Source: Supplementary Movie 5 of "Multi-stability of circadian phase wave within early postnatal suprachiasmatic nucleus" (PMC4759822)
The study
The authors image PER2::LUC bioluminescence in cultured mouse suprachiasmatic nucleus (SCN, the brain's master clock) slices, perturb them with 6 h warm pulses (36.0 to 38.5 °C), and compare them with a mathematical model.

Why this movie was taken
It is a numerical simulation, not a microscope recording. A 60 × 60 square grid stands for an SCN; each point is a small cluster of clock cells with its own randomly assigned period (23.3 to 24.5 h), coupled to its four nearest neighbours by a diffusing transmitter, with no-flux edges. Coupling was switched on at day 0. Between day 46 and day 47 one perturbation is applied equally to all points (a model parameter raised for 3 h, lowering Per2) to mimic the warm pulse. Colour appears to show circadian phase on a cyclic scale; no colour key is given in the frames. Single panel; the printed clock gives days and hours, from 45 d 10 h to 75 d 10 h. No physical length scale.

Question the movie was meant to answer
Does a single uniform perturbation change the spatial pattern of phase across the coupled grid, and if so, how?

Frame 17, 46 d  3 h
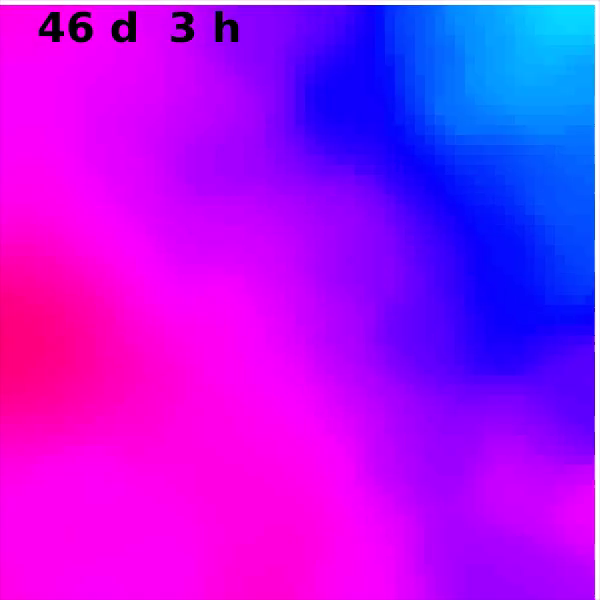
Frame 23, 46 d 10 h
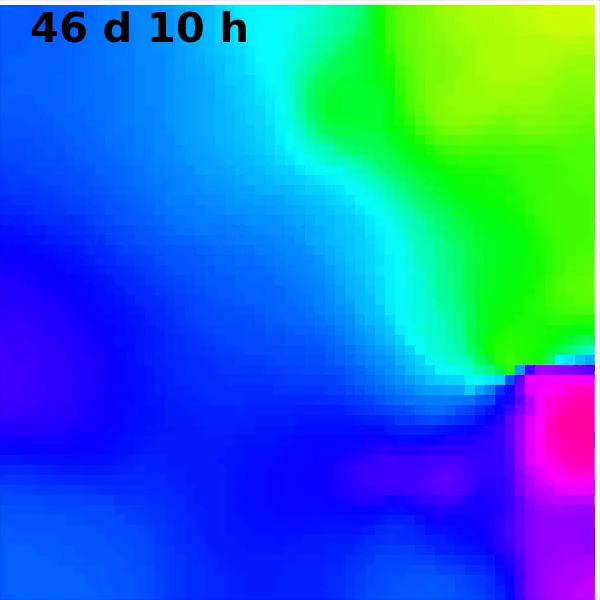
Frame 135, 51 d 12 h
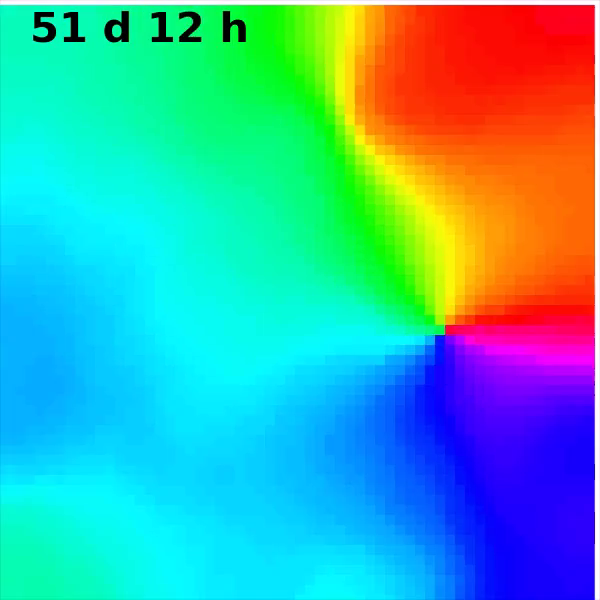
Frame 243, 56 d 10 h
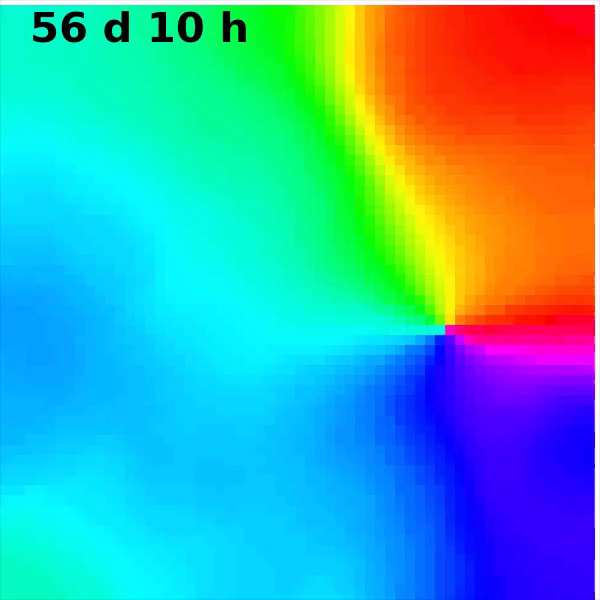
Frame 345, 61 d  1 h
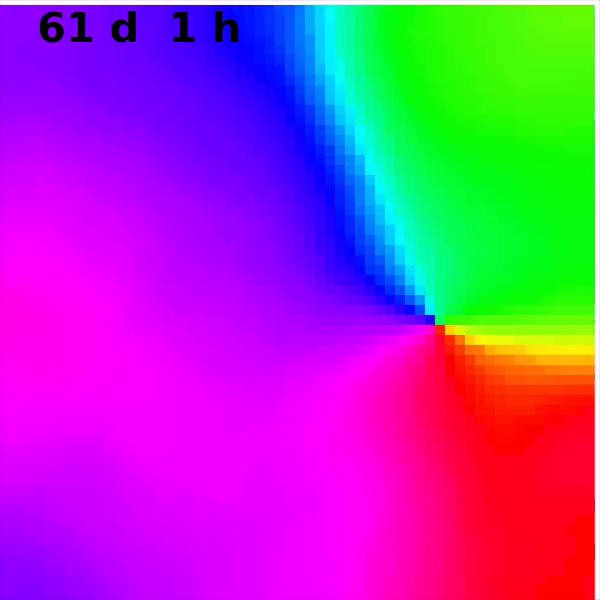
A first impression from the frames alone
A uniform push leaves one unpaired phase pivot because its partner exits through the edge. Seen: before the pulse, phase grades smoothly with no pivot. Two opposite pivots appear at about 46 d 12 h, the one at the edge is gone by about 46 d 14 h, and the other carries a full turn of phase to the last frame, about 30 rotations later. Established: pivots form in opposite pairs inside a sheet, but one can leave through a no-flux boundary, and local smoothing cannot remove the turn left behind. Inference: the edge does two things here. It lets a transient tear become permanent, and the partner that leaves fixes the direction of rotation. A tear of the same kind deep inside the grid should usually heal, as the second one did. In tissue, pulses would then rotate the SCN mainly when the reset zone touches its border.

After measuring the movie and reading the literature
Lone clock pivot left after partner exits edge
In one simulated brain-clock sheet, a uniform pulse tears the timing pattern near the edge, one of the two resulting pivots is lost through the edge within about two hours, and the other keeps the sheet rotating for a month; whether the edge is what makes rotation last was not shown.

Two things first. The test that would decide the claim, moving the same reset patch away from the edge, could not be run. The substitute, an approximate rerun of the model, did not reproduce the lasting pinwheel and spoke against edge exit being enough.

The event itself is as the first reader described, in this one simulation. Before the push there is no pivot and no winding around the rim (13 of 13 decoded frames). The push advances the already leading corner and delays a patch on the right edge. Where the two differ by half a cycle the map tears. At 46 d 12 h there is a positive pivot about 12 sites inland and a negative one about two sites from the edge. Two hours later only the positive one is left, and the rim carries one full turn in 318 of 318 later frames, 29.3 rotations. Edge columns slipped after inland ones, which supports a pair followed by exit, although the negative pivot is caught in one decoded frame.

Part of the explanation is an identity: net winding in a sheet equals the turn around its rim, so an unpaired pivot needs an edge. A cardiac study states the counterpart for periodic sheets. Interior tears healed where seen: the one interior pair in this movie lasted one decoded frame, and all pairs in Movie S4 were gone by frame 93.

That the edge makes a tear permanent is not shown. Of two unpaired near-edge pivots in the movies, this one lasted and the one in S4 vanished by frame 71. In the rerun, net winding arose in 32 of 40 no-flux sheets, for at most 4.1 of 29 days in any, and, as topology demands, in 0 of 40 periodic sheets. Some runs still had defects in the last frame (6 of 40 no-flux, 4 of 40 periodic), so lasting pairs without an edge are not excluded. The rerun needed rescaled rates and stronger pulses. What holds the survivor in place is untested; the authors say spatial inhomogeneity was needed.

The authors plot the edge bubble, the lone pivot and the failed second bubble (Fig. 5e) and track the survivor (SI Fig. S4). They omit the partner. Their later paper reports that slice singularities vanish by collision or by leaving the boundary. The prediction for slices is untested, since tissue borders in S1 are speckled. This is a correct reading of one event of a known kind.

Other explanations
1. A single pivot entered from the edge without a pair. Against: inland columns slipped before the two edge columns, and SI Fig. S4 plots the first position inland at X about 50-52. About 8%; same net winding either way.
2. Colour or phase-reading artefact. Against: perimeter winding is +1 in 318 of 318 frames, with steps mostly near 0.3 rad, and the authors mark the same pivot. Under 1% for the lasting pivot; a few percent for the single-frame negative one.
3. Pre-existing pivot. Excluded: perimeter winding 0 in 13 of 13 early frames, no singular squares in frames 1-23.
4. Permanence is set by local period differences (pinning) or by where the survivor settles, not by the edge. Not tested. For: the authors say the model pinwheel could not be realised without spatial inhomogeneity, and edge-made winding did not last in the reruns. About 60% as the decisive factor.

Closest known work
Nearest: PMC4759822 (opened; source): same event, with edge bubble and lone pivot; lacks the partner and its exit.
PMC9203024 (opened, keyword passages; same group, 2022): slice singularities after a heat pulse 'ultimately disappear, typically by a pairwise collision or exiting off the sample boundary'. Same exit route; described as loss, not as the step that leaves a lone rotor.
PMC10896354 (opened, keyword passages): cardiac models with periodic boundaries have only pair creation and annihilation, hence even tip numbers; non-conducting boundaries would need single-spiral annihilation. Same rule, different system.
Left as new: only the reading that this one pinwheel's partner left through the edge.

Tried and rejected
Pre-existing winding and colour artefact: tested and rejected.
Model rerun from the Methods: the published E gave periods of about 80-85 h, so E was rescaled to about 23.8 h. I did not view the Y8 equation and used the standard form. The published pulse (k1b 1.2, 3 h) shifted single cells by at most 0.06 cycle, so stronger pulses were used (k1b 3, K 1.8; k1b 2.4, K 5.4).
Results, including those against my reading: a check, defects in 37 of 48 no-flux and 34 of 48 periodic runs, 0 left in either at day 12. A check, defects in 36 of 40 no-flux and 32 of 40 periodic runs; in the last sampled frame 6 of 40 and 4 of 40 still had some, 5 of 40 no-flux with nonzero net. Last-defect days were often late (median 28.0 for no-flux runs with net winding, 6.95 for the 4 without, 27.05 for periodic). At face value that is longer survival with edge exchange, but n = 4, and periodic sheets match it. Late dates alongside little total time with net winding suggest intermittent flicker; that is inferred, and total time with defects was not measured. So lasting pairs in periodic sheets are not excluded, and the reruns cannot compare how long edge and interior tears last. They did not reproduce the published pinwheel.
Tissue winding was not computed.

